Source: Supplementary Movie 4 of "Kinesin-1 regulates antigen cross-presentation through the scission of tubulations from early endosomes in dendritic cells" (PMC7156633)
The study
The authors work with dendritic cells from wild-type mice and from mice lacking Kif5b, the heavy chain of the microtubule motor kinesin-1, in blood cell lineages. They ask how the motor and the cytoskeleton affect the movement of internalised material and the presentation of antigen to T cells.

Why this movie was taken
It belongs to a set testing the role of the cytoskeleton. The cells are wild-type bone marrow-derived dendritic cells pre-treated with nocodazole (10 µM), which depolymerises microtubules; companion movies show DMSO (control) and latrunculin B (F-actin depolymerisation). Green is Alexa Fluor 488 wheat germ agglutinin (WGA), taken up in a 5 min pulse and 5 min chase to label early endosomes. Single panel, live spinning disk microscopy, 63x objective, at 37 °C; acquisitions lasted 5 min. The printed clock runs from 02:01 to 04:59 min in the usable frames. No scale bar is visible in the frames shown.

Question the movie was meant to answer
How do the shape and behaviour of WGA-labelled early endosomes change over a few minutes when microtubules are disrupted?

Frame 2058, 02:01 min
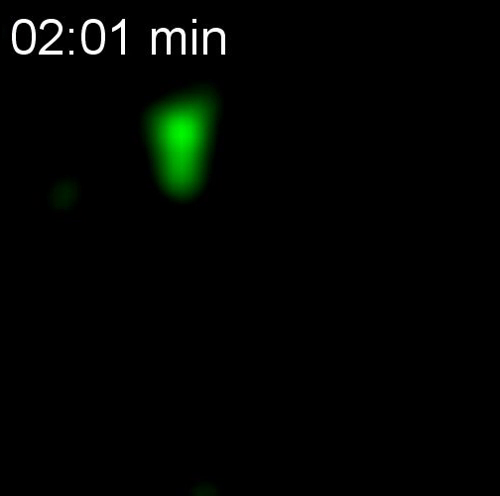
This dendritic cell sorts what it has just swallowed. WGA binds sialic acid and N-acetylglucosamine on surface glycoproteins and enters with them, so after a 5 min pulse and 5 min chase it should mark mainly early endosomes. From there, cargo is either recycled or sent on for degradation and antigen processing. In other cells, kinesins and dynein pull endosomes along microtubules in opposing directions, drawing out tubules and helping them break off, while branched actin on the endosome shapes the membrane and assists scission. Here nocodazole should have removed most microtubule tracks, leaving actin, membrane tension and diffusion, so the test is whether endosomes can still stretch, split and travel.

At 02:01, most of the WGA in view sits in one compartment, with two much dimmer labelled structures well apart from it, probably smaller endosomes or ones slightly out of focus. The main endosome is not a sphere: it is broad and brightest at one end and tapers to a blunt, dimmer end, with a faint corner projecting from the broad side. The membrane may be held under tension by actin or by surviving microtubules, or two touching endosomes may be blurred together by the resolution limit. One frame cannot show whether this shape is fixed or changing.

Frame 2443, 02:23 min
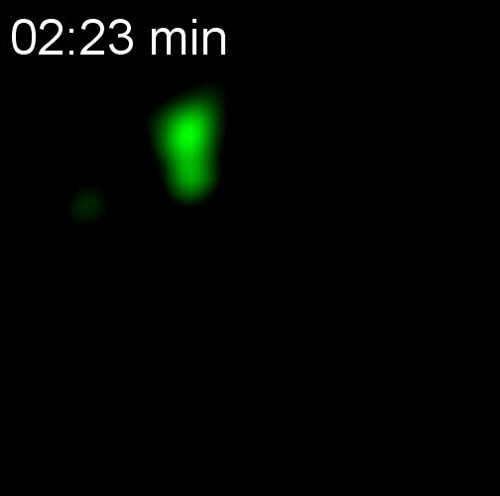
The main endosome stays in one piece and nearly in place, but its membrane is still being reworked. The narrow end swings first one way and then back past its starting line while the broad end keeps its general outline, and from about 02:16 one flank bends inward between them, leaving a shallow waist by 02:23. So the shape is not frozen, yet nothing is drawn out into a long tubule or pinched off. Weak, local forces probably cause this, such as actin pushing on the membrane, thermal bending or a few surviving microtubules. The waist could be an early constriction, but it would also fit two touching endosomes pivoting against each other.

The dim neighbour creeps toward the main endosome in small steps, while the main one creeps the same way but less far, so the gap narrows only slightly. The neighbour's WGA signal more than doubles, probably because it comes into focus rather than by gaining cargo. Such slow movement, without a fast directed run, fits lost microtubule transport. The other dim structure, already cut by the field edge at 02:01, slips out of view by about 02:15.

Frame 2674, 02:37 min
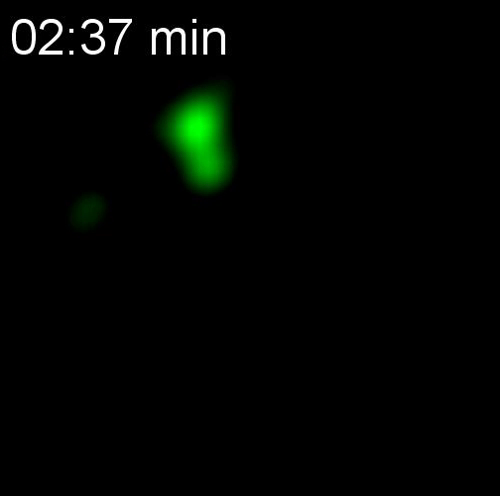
The main endosome bends further but still does not divide. Its narrow end swings steadily toward the side carrying the faint corner, the flank there becomes more concave, and by 02:37 the opposite side of the broad end has drawn out into a blunt point. The compartment now looks more clearly two-lobed, but WGA signal remains continuous through the waist, so there is no sign of scission. The faint corner lengthens slightly around 02:30 and then draws back, which could be a short protrusion that fails to extend, or membrane tilting through the focal plane.

The main endosome also shifts slightly away from its dim neighbour, which stays nearly in place and turns from round to oval. This ends the neighbour's earlier approach, so that was probably local wandering rather than transport toward a fusion partner. Their unequal movement argues against simple drift of the whole field. Actin or nearby organelles probably push on each endosome locally, though the movie shows neither.

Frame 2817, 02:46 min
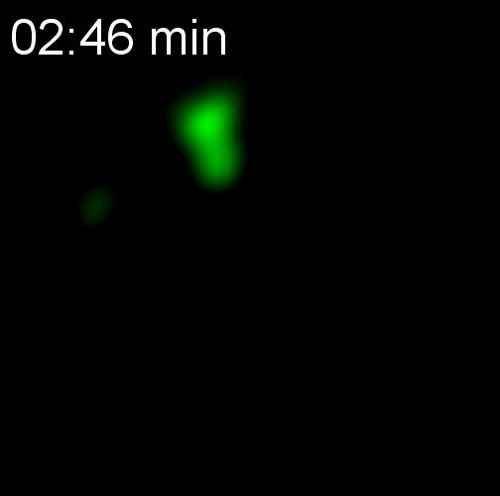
The two endosomes now move mostly together: the main compartment and its dim neighbour creep the same way by similar amounts, so the gap between them barely changes. Independent motors are unlikely to produce such matched steps. A shared cause fits better, such as slow cytoplasmic flow, movement of the whole cell or stage drift, and without a cell outline these cannot be separated. The earlier argument against whole-field drift therefore does not hold for this interval, although local motion could still add to it.

Within the main endosome, the bend holds but does not deepen into a neck. The blunt point on the broad end becomes less sharp, while the faint corner opposite it fills with WGA by 02:46, leaving a three-cornered body with a tapered lobe. Membrane is probably being redistributed or tilted through focus. The corner still forms no long tubule, and WGA remains continuous through the waist, so persistent deformation without scission remains the pattern.

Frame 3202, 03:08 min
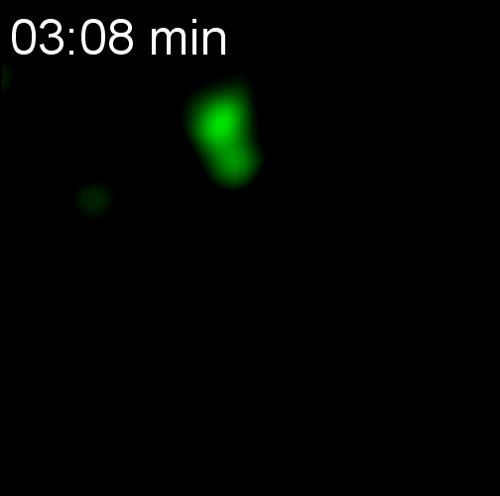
The main endosome loses its bend and then regains it, so its two-lobed shape is not a steady march toward division. The flank waist nearly straightens by 02:53 and returns gradually. At about 03:08 the narrow lobe swings outward within roughly a second, faster than before, leaving a rounder, dimmer lobe set at an angle to the bright one. A bend that relaxes and re-forms suggests flexible membrane pushed by fluctuating forces, probably actin or neighbouring organelles. Two attached endosomes pivoting would look similar, and the clearer lobes now make that harder to dismiss. WGA still bridges the waist, so neither scission nor a long tubule is visible.

The main endosome also creeps away from its dim neighbour, which wobbles, rounds up and ends slightly farther off. The shared motion of the last interval therefore does not persist, and whole-field drift cannot explain all of this movement. A faint WGA structure appears at the field edge from about 02:53. It lies far from where the earlier dim structure left, near the main endosome's level, so it is probably a different endosome.

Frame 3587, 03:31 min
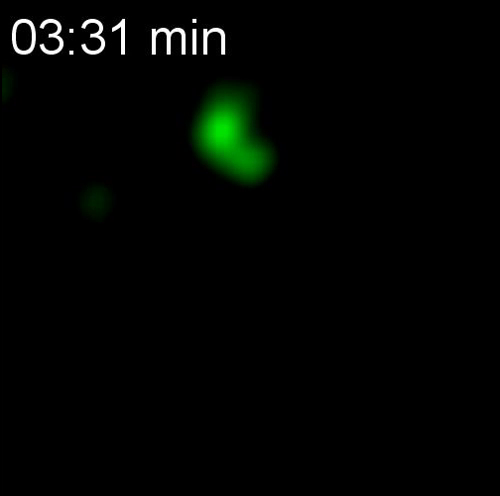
The main endosome folds further without dividing, reaching its strongest bend so far. Its dimmer lobe swings steadily toward the side bearing the faint corner, turning the compartment into an elbow by 03:31. The lobe's centre stays about equally far from the bright core, so the lobe pivots rather than being pulled away, and WGA stays continuous between them. The indentation deepens mainly on the inner flank, whereas scission should narrow the junction from all sides. A sustained sideways push from actin or a neighbouring organelle could do this to one flexible compartment, though two attached endosomes hinging at their contact would still look alike.

At the far end, the pointed corner broadens after 03:23 into a dim, blunt cap, again without growing into a tubule. Membrane is probably spreading there or tilting into focus. The dim neighbour only wobbles and changes outline slightly, so the folding is local to the main endosome, and neither endosome makes a long directed run.

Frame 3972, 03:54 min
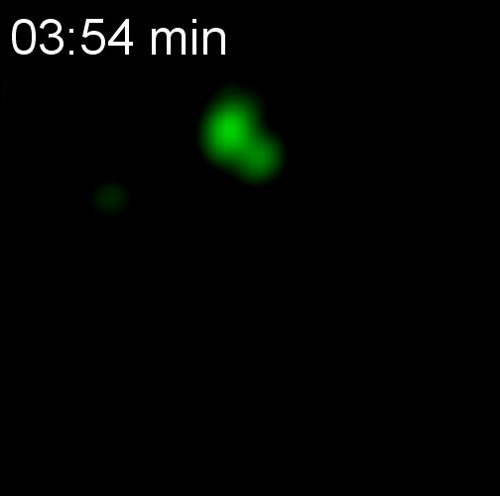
The main endosome's smaller lobe swings out to its sharpest angle of the movie so far, then swings partway back, and the two lobes stay joined. The lobe turns abruptly between 03:46 and 03:50, when it projects most sideways from the bright lobe, and has eased back somewhat by 03:54. The blunt cap at the far end rounds off by 03:46, and the outer flank, nearly straight during the earlier fold, becomes shallowly indented by 03:50 and stays so at 03:54. The waist is now indented on both sides, which simple bending explains less well. It could be an early constriction, or two touching endosomes rounding up under membrane tension; a lobe that turns within seconds at constant distance fits a hinge between two bodies at least as well as a bending sac. The lobe centres stay as close as before and WGA still fills the junction, so scission is not shown. Loss of a microtubule-based pull could leave such a neck unsevered, but that is a guess.

The main endosome and its dim neighbour shift the same way, mostly before 03:40, the neighbour somewhat farther. Shared flow or drift plus local wandering probably explains this, without directed transport. The faint structure at the field edge fades.

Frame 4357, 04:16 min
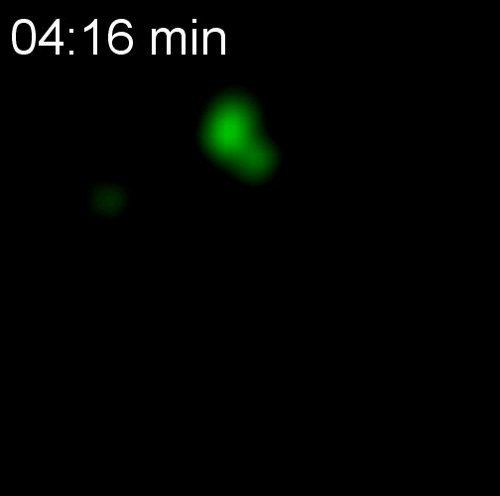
The main endosome relaxes its two-lobed form without dividing, so the two-sided waist was not a scission neck closing steadily. Between 03:57 and 04:05 the indentation on the inner flank becomes shallower and the outer flank straightens, while the dimmer lobe swings partway back toward the long axis of the bright one. The elbow opens, but around 04:13 it folds again for a few seconds, and a moderate bend remains at 04:16. The lobes stay about equally far apart with WGA continuous between them, which again suggests fluctuating pushes on flexible membrane or a hinge between two attached endosomes. Total WGA signal falls by about 15%, and the smaller lobe dims more than the bright one. Bleaching probably explains the overall fall, and tilt or focus the lobe's extra loss, so this does not show cargo leaving.

Both endosomes shift the same way until about 04:05, then return nearly to where they began, probably through shared cytoplasmic, cell or stage motion. The neighbour briefly turns oval at 04:09, then rounds up. Neither makes a sustained run, as expected if microtubule tracks are scarce.

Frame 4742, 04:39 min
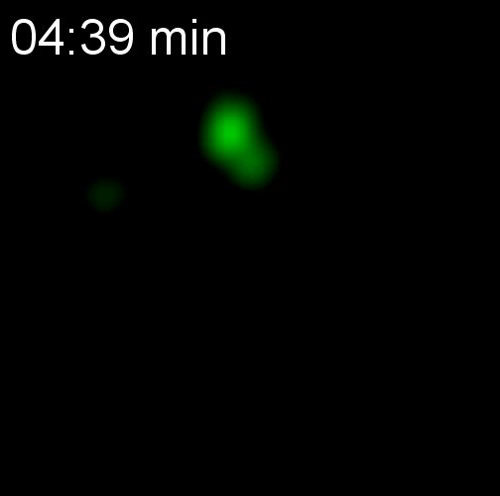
The main endosome first almost loses its bend and then pinches in at its waist a second time, still without dividing. Near 04:21 the inner indentation becomes very shallow and the lobes merge into a more compact body. The bend then deepens again, and the smaller lobe pivots slightly closer to the bright lobe's long axis, mostly after 04:32. By 04:36 the outer flank is indented again, so the waist narrows from both sides as it did near 03:54, and it stays that way at 04:39. The lobe centres ease slightly apart as the waist returns, but WGA still fills the junction. A waist that forms, relaxes and re-forms within a minute looks more like a reversible deformation than committed scission. It would suit flexible membrane lacking a sustained pull to stretch the neck, or two attached endosomes whose contact becomes clearer as they rotate; the frames cannot decide between them.

Both endosomes first creep the same way until about 04:24. The main one then reverses while its neighbour largely keeps its shift, so local wandering probably adds to shared motion. The neighbour turns obliquely oval around 04:28 and rounds up again, with no directed run.

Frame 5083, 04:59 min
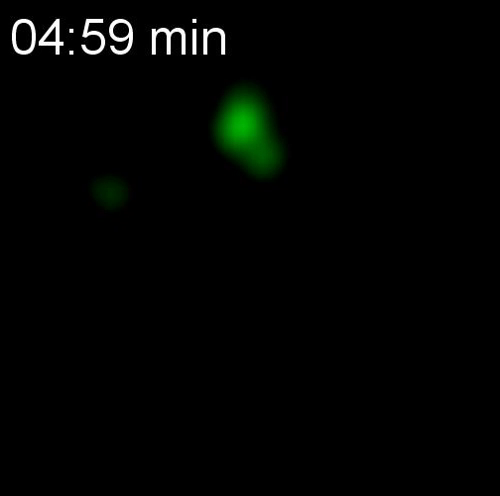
The main endosome loses its waist again, so this second pinch is also reversible. Both flanks are indented at 04:42, then largely fill out by 04:46 as the lobes merge into a more compact body. It then lengthens, the inner flank bends in again by 04:54, and the outer flank is shallowly indented once more by 04:59. WGA still bridges the lobes, whose centres draw together and then ease apart again. Recovery within seconds suits flexible membrane under fluctuating pushes, or two attached endosomes rolling against each other. The broad end also narrows and dims while its neighbour does not; bleaching, tilt and focus probably contribute, and cargo loss is not shown.

Both endosomes creep the same way overall, the main one farther, so shared motion plus local wandering still fits. Throughout the movie, this endosome keeps deforming but shows no long tubule, scission or directed run. In the DMSO companion movie, by contrast, labelled endosomes extend tubules, branch and appear to break apart within seconds. The difference fits a role for microtubules in stretching and dividing early endosomes, though it compares one cropped field with another.

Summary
Dendritic cells sort internalised glycoproteins in early endosomes, marked here by WGA. In other cells, microtubule motors move these compartments and pull on their membrane, a tension thought to aid scission (PMC4021352), while branched actin pushes on it (PMC8047104). With nocodazole expected to have removed most microtubules, one main endosome kept changing shape without visibly dividing. It began as a tapered body (02:01), bent into two lobes (02:37), straightened around 02:53 and folded into an elbow by 03:31, and its smaller lobe swung out farthest near 03:50. Its waist was indented on both sides near 03:54, relaxed by 04:05, refolded briefly at 04:13, nearly straightened at 04:21, narrowed again at 04:36–04:42, filled out by 04:46 and was dented again by 04:59. WGA bridged the lobes throughout. Actin, neighbouring organelles, thermal bending or residual microtubules could drive this, though none was labelled. Two attached endosomes pivoting against each other would look similar. The main endosome and its dim neighbour crept the same way overall, with a modest increase in their separation, so shared cytoplasmic, cell or stage motion probably explains much of their displacement.

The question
After nocodazole, the main WGA-labelled endosome bends, pinches and relaxes over seconds to tens of seconds, but forms no long tubule and shows no resolved scission. Neither it nor its neighbour makes a fast directed run. The frames at 02:37, 03:31, 03:50, 04:21, 04:42 and 04:59 show this best, and the first two minutes of the recording show the same undivided compartment, already two-lobed at times. The DMSO control differs clearly: several endosomes extend tubules, branch, meet and appear to break apart within seconds. Over 5 s the labelled area overlaps itself by about 83% here but only about 33% in DMSO, with latrunculin B in between at about 67%. The comparison supports microtubules being needed for fast reshaping, movement and division of early endosomes. It remains partial: each condition is one cropped field, small buds are unresolved, and the main compartment might be two touching endosomes. Many endosomes per condition, and confirmation that microtubules were lost, are still needed.

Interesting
First, the two-sided waist forms and relaxes at least twice, roughly 45 s apart. Actin may squeeze the membrane without completing scission, but the outer dent is only a few percent of the endosome's width. Confidence is moderate for the shape change and low for the cause. Imaging F-actin and dynamin, then adding latrunculin B to nocodazole, would test it.

Second, the smaller lobe fades faster than the bright one: its signal falls from about 65% of the bright lobe's at 02:46 to about 40% by 04:55. Uniform bleaching would keep that ratio constant, and in one freely connected compartment mobile WGA-bound glycoproteins should tend to even out. The lobes may be separate endosomes or joined by a restrictive neck, but a lobe tilting out of focus would look the same, so confidence is low. Bleaching one lobe, alongside super-resolution or electron microscopy, would test continuity.

Third, the main endosome loses nearly half its signal between 02:23 and 04:59. Bleaching is the simplest cause, since labelled signal also falls in the DMSO and untreated wild-type movies. The neighbour does not dim, but it was coming into focus early on, so it is a poor reference. Unseen small carriers removing cargo cannot be excluded. Confidence is low; fast volumetric imaging with a bleaching correction would distinguish these.

